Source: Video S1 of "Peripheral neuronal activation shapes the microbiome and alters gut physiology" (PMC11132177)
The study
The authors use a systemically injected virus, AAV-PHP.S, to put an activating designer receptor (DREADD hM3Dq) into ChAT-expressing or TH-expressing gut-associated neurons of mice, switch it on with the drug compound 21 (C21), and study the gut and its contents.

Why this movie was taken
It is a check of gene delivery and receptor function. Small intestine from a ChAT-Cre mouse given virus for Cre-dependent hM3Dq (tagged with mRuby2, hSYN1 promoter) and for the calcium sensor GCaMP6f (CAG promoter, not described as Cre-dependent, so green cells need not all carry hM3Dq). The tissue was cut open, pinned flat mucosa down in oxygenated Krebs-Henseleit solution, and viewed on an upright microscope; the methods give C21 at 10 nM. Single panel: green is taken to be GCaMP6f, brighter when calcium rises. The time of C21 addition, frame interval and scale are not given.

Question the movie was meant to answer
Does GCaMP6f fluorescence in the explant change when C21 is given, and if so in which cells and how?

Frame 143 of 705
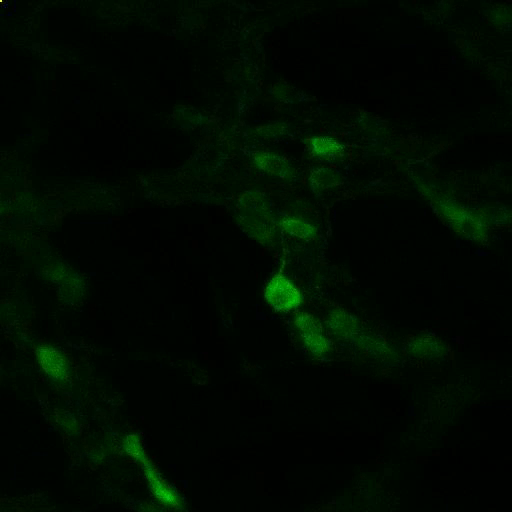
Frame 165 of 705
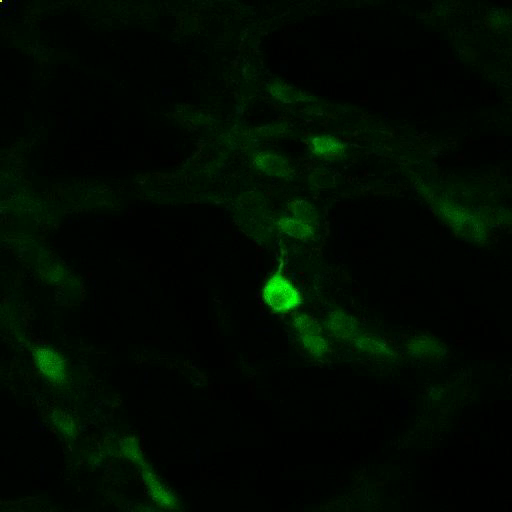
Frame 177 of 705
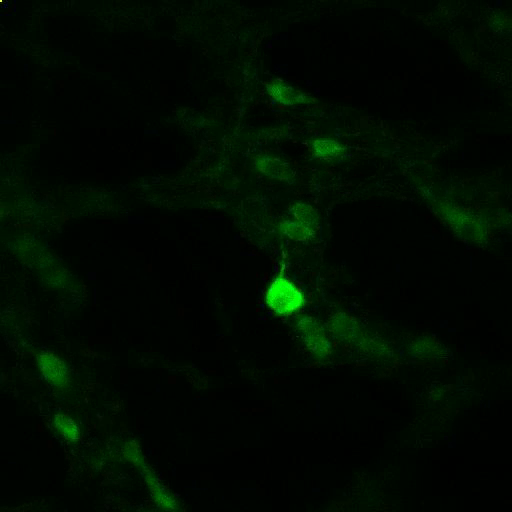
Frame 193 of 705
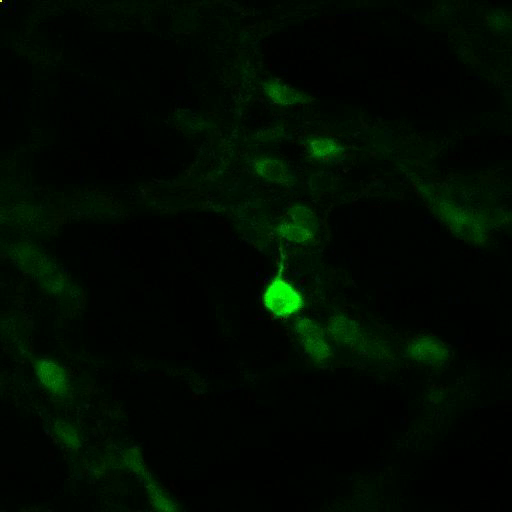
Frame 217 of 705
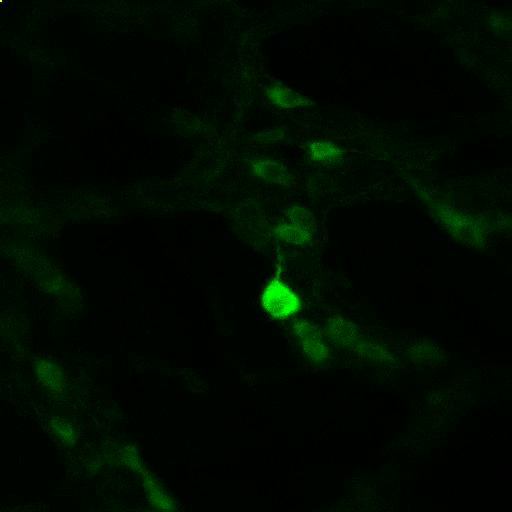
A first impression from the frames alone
One set of neurons loads calcium while a neighbouring set goes dim and stops fluctuating. Seen: between about frames 145 and 175 the rounded, tucked and topmost somata brighten, while the ring-like and paired somata almost disappear (compare 141 with 177 to 217). The oval and ragged neurons stay sharp and steady, so focus and bleaching are poor explanations. Known: hM3Dq activates cells through Gq, so direct receptor action should raise calcium, not lower it. Inference: the loss is probably indirect, from inhibitory transmission, withdrawal of excitatory drive, or reduced excitability after mechanical change. A check of an activating receptor would not be expected to show a silenced group. The C21 time is unknown, so this could also be a spontaneous change of network state.

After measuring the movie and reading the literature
Some gut neurons go quiet as neighbours light up
In one recording of mouse gut carrying an activating designer receptor, four of 22 measured spots on nerve cells lost about half their calcium glow and most of their flicker while four others brightened, and the quiet cells recovered only much later.

This is one recording with one episode. C21 timing, receptor presence in each cell, a reference colour, control tissue and synaptic blockers are all missing, so cause and mechanism are untested.

What is seen is nevertheless clear. The movie was made to show that an activating receptor raises calcium in gut neurons. Of 22 soma regions measured, 4 load calcium for a sustained time and 4 do the reverse. The ring-like and paired somata, one below the ragged cell, and a round soma in the left ganglion fall to 46-60% of their earlier brightness, reaching half-fall at frames 145-159. Each drop is larger than any elsewhere in its own trace. Their flicker falls about three- to fourfold, and they stay low until frames 407-511. Ring and paired touch, so there may be three independent signals. A faint fifth soma fails the same test, and an edge cell with a shorter dip is not counted. The spindle soma spikes only briefly.

Focus is a poor explanation centrally: steady cells lie between the dim ones, and real focus slips and simulated blur affect them too. It is less firmly excluded for the left cell, whose sharpness drops about 10%. Recovery excludes bleaching. The large tissue displacement comes after the fall. Three of four dim cells begin falling before the earliest loader rises, but one does not, so the order is only suggestive. Other measurements went against a tidy story: ring flicker stays low after brightness returns, and the two groups show no consistent fast antiphase.

The best reading is a network switch in which a few tonically active neurons lose drive or are inhibited. Ongoing transients in cholinergic myenteric neurons need synaptic input, so loss of drive is plausible. A spontaneous motor-complex-like episode is at least as likely as a C21 effect, although the paper finds more colonic motor complexes with C21 in receptor-carrying ChAT mice (Figure 6G).

The paper's text reports only a gradual increase; Figure S5G shows rising cells and no dimming, and I could not match its field to the movie. Figure 1 shows labelling only.

The nearest known result is in mouse colon, where some tonically active nitrergic neurons reduce their transients at a motor complex while others begin long trains. Left as new is a small-intestine, designer-receptor preparation with a quiet state that outlasts the loading. Marked C21 timing, mRuby2, Cre-negative tissue and synaptic blockers would decide.

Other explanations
Signal versus artefact. Focus or local tilt (about 0.1, highest for the single left-ganglion cell). For: tissue moves, no reference colour, left-soma sharpness falls about 10%. Against: steady central neighbours, true focus slips dim them too, flicker falls more than the mean. Bleaching or rescaling (<0.02). Against: recovery, steady neighbours.

Given a real fall, the trigger (these are alternatives):
1. Spontaneous motor-complex-like episode (about 0.45). For: cells active from frame 1; opposite responses are reported at spontaneous complexes (PMC4639702). Against: nothing decisive, one episode only.
2. C21-driven network change (about 0.35). For: the movie is cited as a C21 response; Figure 6G shows C21 plus DREADD raising colonic motor-complex frequency in ChAT mice. Against: no timing mark; different gut region.
3. Tissue movement (about 0.1). For: small shifts (up to 3.8 px) occur during frames 157-169. Against: those lie within the earlier range (3.2 and 5.2 px); the large vertical displacement develops after about frame 173, after half-fall. Mechanosensitive neurons are known (listing only).
4. Direct hM3Dq effect in the dim cells, such as depolarisation block (about 0.1). For: receptor carriers are unknown. Against: no initial calcium rise in these cells.

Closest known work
Nearest: PMC4639702 (opened at passages), GCaMP3 in mouse colon. At a spontaneous motor complex some tonically active nNOS neurons reduced their transients while other, quiet nNOS neurons fired sustained trains; oral elongation appeared to suppress some neurons. Same: opposite responses of intermingled myenteric neurons. Differs: colon, identified class, no designer receptor, linked to contraction. Left as new: small intestine, a designer-receptor preparation, and a low state that outlasts the loading; causation by C21 is not shown.

PMC9232139 (opened at passages): stimuli evoking slow EPSPs suppress evoked calcium transients in many mouse colon neurons and enhance others, for tens of seconds. Differs: electrical conditioning, evoked signals.

PMC8365335 (opened at passages): spontaneous transients in cholinergic neurons need nicotinic/5-HT3 input. No such episode in the passages read.

PMC11937701 (opened at passages): colon cholinergic and nitrergic neurons with contractions; no matching silencing in the passages read.

PMC3388088, PMC4602087 (not opened, listing): mechanosensitive enteric neurons.

No listing described hM3Dq in cholinergic enteric neurons silencing neighbours.

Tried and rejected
Focus: tested with natural slips, simulated blur and sharpness; rejected for the central cells, less firmly for the left one. Bleaching/scaling: rejected. Movement as trigger: unlikely, since the large displacement is later. Antiphase coupling between groups: not supported, fast detrended correlations between dim cells and the rounded loader are weak (-0.26 to 0.18). Shared fast drive in the dim set: ring and paired correlate (0.62, 0.50) but touch; others are weak. Faint soma: fails the step test. Spindle soma as sustained loader: rejected. Dating C21 from Figure S5G: field not matched.

